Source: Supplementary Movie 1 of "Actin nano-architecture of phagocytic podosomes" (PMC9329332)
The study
The authors use super-resolution microscopy to examine podosomes, actin-rich adhesion structures, in macrophages during frustrated phagocytosis. In this model, cells meet IgG antibody printed on glass in disks; they try to engulf it but cannot, because it stays attached to the coverslip.

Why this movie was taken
Most of the study uses the RAW 264.7 macrophage line, so this movie looks at a primary mouse macrophage (derived from bone marrow) meeting a 15 µm IgG disk. The live cell expresses FcγRIIA-EGFP, a receptor macrophages use to bind IgG (cyan in the frames, though the legend calls it green), and Lifeact-mCherry, which marks F-actin (magenta). No separate channel for the IgG disk is described. Single merged panel, confocal microscopy, one image every 5 s; the printed clock runs from 00:00 to 08:15 (min:s). Scale bar 10 µm.

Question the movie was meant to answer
How are F-actin and the Fcγ receptor distributed in a primary macrophage at an IgG disk, and how does this change over time?

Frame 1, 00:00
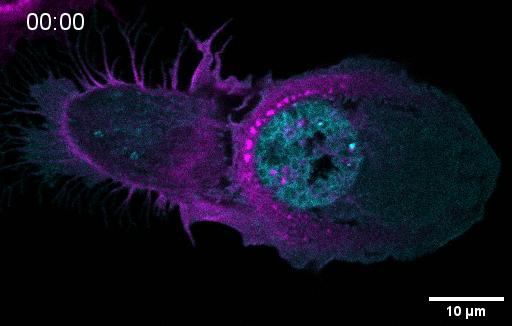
This primary macrophage has already engaged the IgG disk and is held in frustrated phagocytosis. FcγRIIA-EGFP is concentrated in a patch about 15 µm wide, matching the printed disk, which suggests that receptors have been trapped there by binding immobile IgG. From other work, clustered Fcγ receptors are phosphorylated by Src-family kinases and recruit Syk, and the downstream signals drive Arp2/3-dependent actin assembly that pushes membrane around a target. Here the target cannot be lifted off the glass, so the cup stays flat and open to imaging.

Lifeact shows the actin response is uneven. Bright F-actin puncta, probably podosome cores, line up just outside the receptor patch along roughly one side, and the lower flank already holds a few isolated, weaker cores in line with that row. Other puncta lie inside the patch. The opposite edge, facing a broad, actin-poor lamella, has no such row. Dark gaps within the patch lack both markers, perhaps where the membrane is not in contact with the glass or IgG is missing.

Beyond the disk, the elongated region on the podosome side has a cortical actin rim and many thin processes, probably retraction fibres or filopodia. It is probably the other end of the same cell: an unbroken strip along the lower side joins it to the podosome region, and both carry similar FcγRIIA signal, whereas a cell at the edge of the field shows Lifeact with almost no receptor. The movie can test whether the podosomes persist, turn over or complete a ring, and whether the receptor stays confined.

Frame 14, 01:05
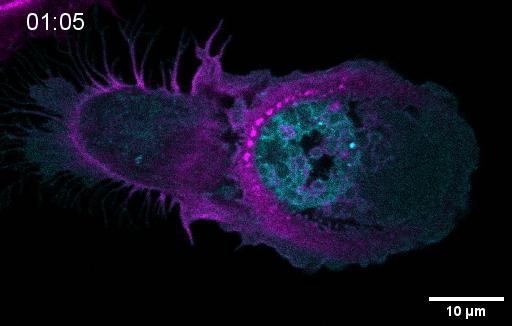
The macrophage keeps a stable podosome row at the disk edge while actin inside the disk is remodelled. Most of the bright Lifeact cores along the margin can be followed for the whole minute, the weaker cores on the lower flank also hold their places, and the row's far end becomes better defined, but the ring stays open on the lamella side. The edge podosomes are probably sustained by continued actin assembly at the IgG boundary.

Interior actin has mixed lifetimes. The two brightest puncta inside the patch fade within about 30 s, whereas a cluster near the upper row and a loop about 2 µm wide beside the central pockets persist and become clearer, and further faint loops appear.

FcγRIIA stays confined to the disk, as expected if immobile IgG traps it, but its pattern coarsens into a mesh around dimmer pockets. Local membrane lifting or remodelling could explain this; so could a small focus shift.

The broad lamella retracts 2–3 µm and its edge becomes scalloped, while diffuse F-actin thickens along the disk's lower flank. Contraction could drive the withdrawal, but myosin is not labelled.

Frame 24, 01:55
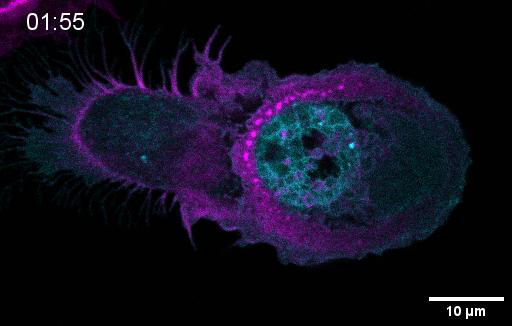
The macrophage keeps assembling actin along the IgG boundary. The same large edge cores persist, the smaller cores toward the row's far upper end stay resolved, and a discrete punctum sharpens beyond the lower end. The row may be growing by adding cores at its ends, but the lamella side is still open. Persistence of cores does not mean static actin: in other podosomes, filaments turn over within a lasting core.

Inside the disk, some actin loops now close down instead of simply vanishing. One about 2 µm wide condenses into a compact punctum within roughly 25 s, while another breaks up, and the loop beside the central pockets keeps its size and place. Local membrane pockets constricting, or actin reorganising toward a podosome-like core, could explain the condensation. FcγRIIA holds its mesh and outer limit, consistent with trapping by fixed IgG.

The broad lamella's retraction slows a little, to about 1.3 µm, and F-actin begins to gather as a faint rim inside its outer border, enclosing the actin-poor zone. A small ruffle emerges on the upper flank and a fringed margin appears outside the podosomes. That margin borders a gap within what is probably one cell, because the strip along the lower side still joins the two halves.

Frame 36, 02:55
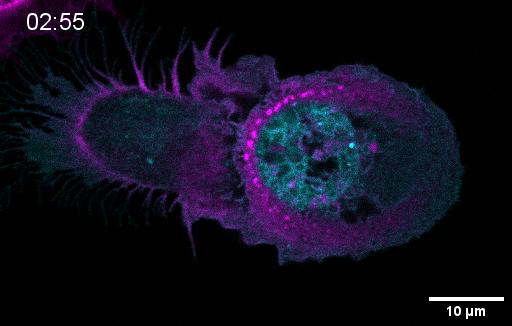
The macrophage keeps its older cores and strengthens those ahead of the main row. A core in the actin-rich lower flank, present from the start but dim around 01:30, brightens again from about 02:05 and persists, with a gap separating it from the main row. This suggests that assembly at fixed sites along the IgG boundary rises and falls, although the lamella side remains open.

In the lamella, F-actin builds into a broad band whose brightest part lies about 7–8 µm beyond the disk, and its inner edge starts to encroach on the actin-poor zone. New actin is therefore arriving from the lamella's outer part and flanks. The lamella itself withdraws about another 1 µm.

Inside the disk, one cluster near the upper edge brightens by 02:25, then disperses by 02:55 as the receptor signal around it dims, while the loop beside the central pockets persists. Meanwhile, actin strands invade a neighbouring dark pocket, so that pocket is not simply missing IgG; local membrane lifting or remodelling is more likely. FcγRIIA otherwise stays confined.

The margin behind the podosomes also draws inward, leaving fine processes that are probably retraction fibres. An actin spot appears just beyond the disk on the lamella side by about 02:50, too recently to identify.

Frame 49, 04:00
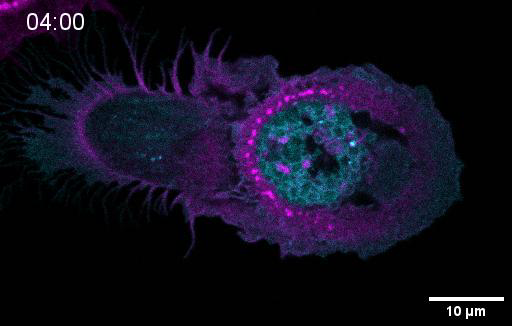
The macrophage is spreading podosome assembly further around the IgG boundary. Along the lower flank, new Lifeact cores fill the gap to the isolated core from about 03:10 and strengthen, and by 03:30 a weak core farther along the arc brightens. The older mid-row cores persist but become less dominant, while the core at the upper tip dims, so extension is not symmetric. Local Fcγ receptor signalling probably sustains this assembly, but the ring remains open.

Across the lamella, the F-actin band brightens and its inner edge advances toward the disk, shrinking the actin-poor zone. This may be an inward wave of assembly or inward flow of an existing network. The outer lamella meanwhile nearly stops retracting, so the advance is not simply the cell edge moving in.

The first lamella-side spot fades by about 03:40, so it did not become a lasting podosome, but another forms in the band about 6 µm beyond the disk and persists. A gap lacking both markers opens beside the disk by about 03:05 and lengthens toward this spot, probably where the ventral membrane lifts from the glass; a vacuole is possible.

Inside the disk, actin gathers into compact patches by 04:00, one persisting from 03:30, and the loop beside the central pockets fills in. FcγRIIA remains confined, and its mesh now outlines rounded pockets, some of them filled with actin.

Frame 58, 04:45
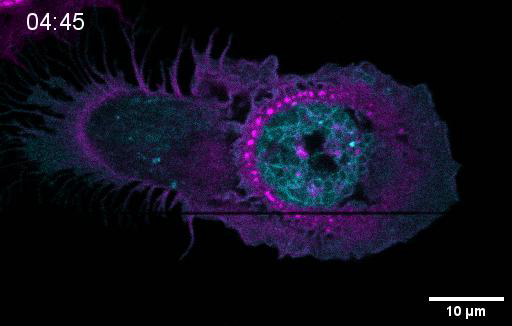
The macrophage now strengthens the upper part of its podosome arc and rearranges the lower part. The upper cores resolve into a regular chain, reversing the dimming at the tip seen earlier. On the lower flank, the bright core that led the arc fades, but smaller cores on either side of it and farther along strengthen (a missing scan line hides some of them at 04:45). Assembly therefore shifts between neighbouring sites along the IgG boundary while the arc as a whole keeps growing.

The F-actin band crossing the lamella closes in: its brightest part now lies about 5–6 µm beyond the disk and its inner edge about 2–3 µm away, leaving only a small actin-poor island. The outer lamella barely moves.

The long gap in the lamella largely closes between 04:15 and 04:20, leaving a remnant beside the disk. Such rapid refilling fits lifted ventral membrane settling back onto the glass, though a collapsing vacuole remains possible. Small rounded gaps open outside the upper podosomes, perhaps from similar lifting.

Inside the disk, one actin patch fades by about 04:20, while another forms beside the central pocket by 04:40, yet the loop nearby persists. FcγRIIA remains concentrated over the disk, but its mesh develops straighter strands, possibly membrane folds under tension, and on the lamella side receptor-bearing loops bulge about 1 µm past the disk edge.

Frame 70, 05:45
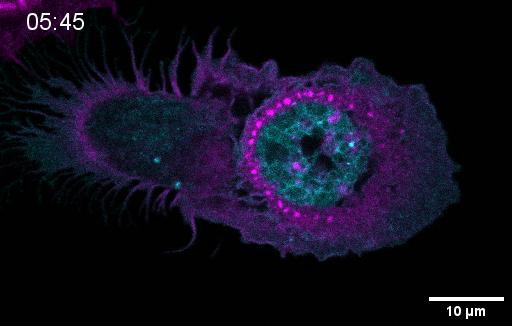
The macrophage now extends its podosome arc at both ends. Along the lower flank, Lifeact cores resolve by about 05:05 into an evenly spaced chain that persists. At the upper end, cores strengthen beyond the old tip, with weaker ones toward the lamella. On the lamella side, the F-actin band moves in to about 3 µm from the disk and erases the last of the actin-poor zone, but no row of cores closes the ring there. The band has come from the outer lamella at roughly 1.5–2 µm per minute, so this side is being supplied from outside and not only by spread along the IgG boundary. For comparison, actin rings on IgG-coated glass expand at about 2.4 µm per minute (PMC12111861), though outward.

Inside the disk, the patch beside the central pocket fades, while another below it strengthens and condenses into a punctum by 05:45. The small actin ring beside the pockets persists, so it now outlasts every other interior structure.

FcγRIIA stays concentrated over the disk. The lower central pocket shrinks as receptor signal returns, while another area near the podosome row dims. This favours shifting membrane contact over missing IgG. The gap beside the disk widens, then narrows to a crescent, again consistent with local lifting and reattachment.

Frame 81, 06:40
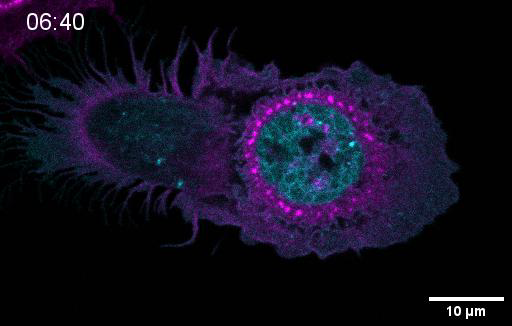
The macrophage is now close to surrounding the IgG disk with actin. The incoming F-actin band reaches the lamella side: the crescent gap fills by about 06:10, and F-actin then abuts a rounder, sharper FcγRIIA boundary. The receptor-bearing loops that bulged past the edge there draw back as the actin arrives, as expected if membrane is settling onto the IgG border or being pressed against it. Cores strengthen down from the upper tip into this formerly open side, including a bright one by 06:40. Below it the cores are still weak and scattered, so the podosome ring is nearly continuous but uneven. This supports diffuse actin preceding core maturation.

Inside the disk, the punctum seen at 05:45 splits and disperses by about 06:20, so it was not a lasting podosome. Meanwhile a small actin ring forms near the upper edge, another patch appears near the lower edge by 06:30, and the older ring beside the pockets persists. The two central pockets stay dark but both shrink slightly, so receptor-bearing membrane is still regaining contact there.

Outside the podosomes, rounded gaps separated by thin strands multiply, first along the upper arc and then below. Membrane lifting between radial attachments could explain them. The outer lamella barely moves.

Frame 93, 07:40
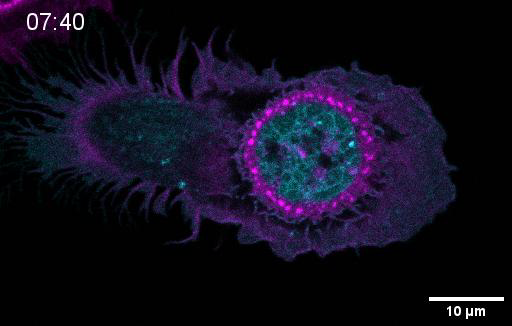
The macrophage now closes its podosome ring around the IgG disk. On the formerly open lamella side, Lifeact cores strengthen from the upper tip downward, and by about 07:30 the weak, scattered cores below resolve into a chain that meets the lower arc. The incoming F-actin ends as a narrow band centred about 1 µm outside the disk: Lifeact rises around the cores while it falls a few micrometres farther out. This supports a diffuse-to-core sequence. Actin may be drawn into podosomes, or the surrounding network may disassemble as cores grow.

Outside this band, gaps separated by thin radial strands spread along the lower lamella side, and a larger gap opens higher up. Ventral membrane is probably lifting between attachments as the ring consolidates, while the outer lamella barely moves.

Inside the disk, the small upper actin ring fades. A punctum appears beside the central pockets by 07:00, then becomes a short streak by 07:40. The lower patch lasts the whole minute and the older ring beside the pockets is still there, now more filled in, so interior actin includes durable structures. FcγRIIA stays confined, but the upper central pocket largely refills while one nearer the original podosome row darkens, again favouring shifting membrane contact.

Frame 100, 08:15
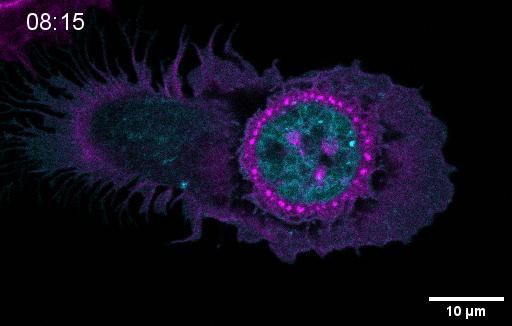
The macrophage now maintains its podosome ring around the IgG disk. Most Lifeact cores keep their places, although those along the lower lamella-side arc are still weaker and less distinct. The ring is therefore closed but uneven, and probably sustained by continuing actin assembly at the IgG boundary.

Inside the disk, actin gathers into three larger patches. The streak beside the central pockets gives way to a ring-shaped patch with a short tail by about 08:00, which fills in by 08:15. The older lower patch condenses and brightens by 08:05, then dims slightly by 08:15, while a spot near the lamella-side edge fades. The third patch is the long-lived actin ring beside the pockets, now brighter and filled. These patches are broader and more changeable in shape than the edge cores, so they may be a different kind of actin assembly.

Outside the ring, the thin radial strands on the lower side become less distinct and rounded gaps enlarge, probably as ventral membrane lifts. FcγRIIA stays confined to the disk behind a sharp edge, while podosomes surround it, consistent with receptor trapping by fixed IgG and preferential podosome assembly at its border.

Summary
A macrophage binding IgG it cannot lift off the glass traps Fcγ receptors over the target and builds actin at its border. From other work, clustered receptors recruit Syk, whose signals remodel actin (PMC4789268). Here FcγRIIA already fills the disk at 00:00, while Lifeact cores, probably podosomes, form a row along one side with a few isolated cores on the lower flank. The arc then grows unevenly: cores fill the lower flank from about 03:10, and by 05:45 both ends have extended. On the lamella side, a band of diffuse F-actin builds up 7–8 µm beyond the disk by 02:55, moves inward at roughly 1.5–2 µm per minute, reaches the disk by 06:40 and resolves into cores that close the ring by about 07:30. The ring persists to 08:15, still weaker along the lower lamella side.

Inside the disk, many actin patches and loops come and go within tens of seconds, but one small actin ring beside the central pockets lasts the whole movie and a lower patch nearly two minutes. The lamella withdraws about 4 µm by 02:55, then nearly stops.

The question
The movie answers the question clearly for the pattern in this cell, but only partly for its cause. FcγRIIA is enriched across the disk in every frame, with a changing mesh and dim pockets inside. F-actin is concentrated in cores just outside that patch, plus interior patches. Over time the receptor stays over the disk, though on the lamella side its edge is loose, with loops bulging about 1 µm outward around 04:45, until actin arrives and it sharpens. The cores go from a one-sided row (00:00, 01:55) to a longer arc (04:45), a nearly continuous ring (06:40) and a closed ring (08:15). The movie cannot show the IgG edge directly, first contact, receptor signalling or whether other primary macrophages behave alike. Podosome identity rests on Lifeact alone.

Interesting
First, the last part of the ring is supplied from outside: diffuse F-actin sweeps inward across the lamella, cores form where it meets the IgG border, and the actin farther out then thins. I am fairly sure of the direction and sequence, not of the mechanism, which could be a wave of assembly, inward flow or contraction. In RAW macrophages, experiments suggest ring patterning needs Cdc42 but not myosin (PMC9560619). Photoactivatable actin would separate flow from assembly, and acute Arp2/3 or myosin inhibition could test the drive.

Second, interior actin condenses and disperses while receptor pockets dim and refill, yet one actin ring endures. This could be local membrane lifting and failed attempts at engulfment. The changes are clear but the explanation is tentative, since focus shifts could contribute. A membrane dye with TIRF or interference reflection imaging, plus labelled IgG, would help.

Third, gaps divided by thin radial strands multiply outside the ring as it closes, after lamella retraction has slowed. Podosomes may pull on the surrounding membrane or become its main anchors. I am moderately sure of the timing and unsure of the mechanics. Traction-force or contact imaging with myosin inhibition could test this.

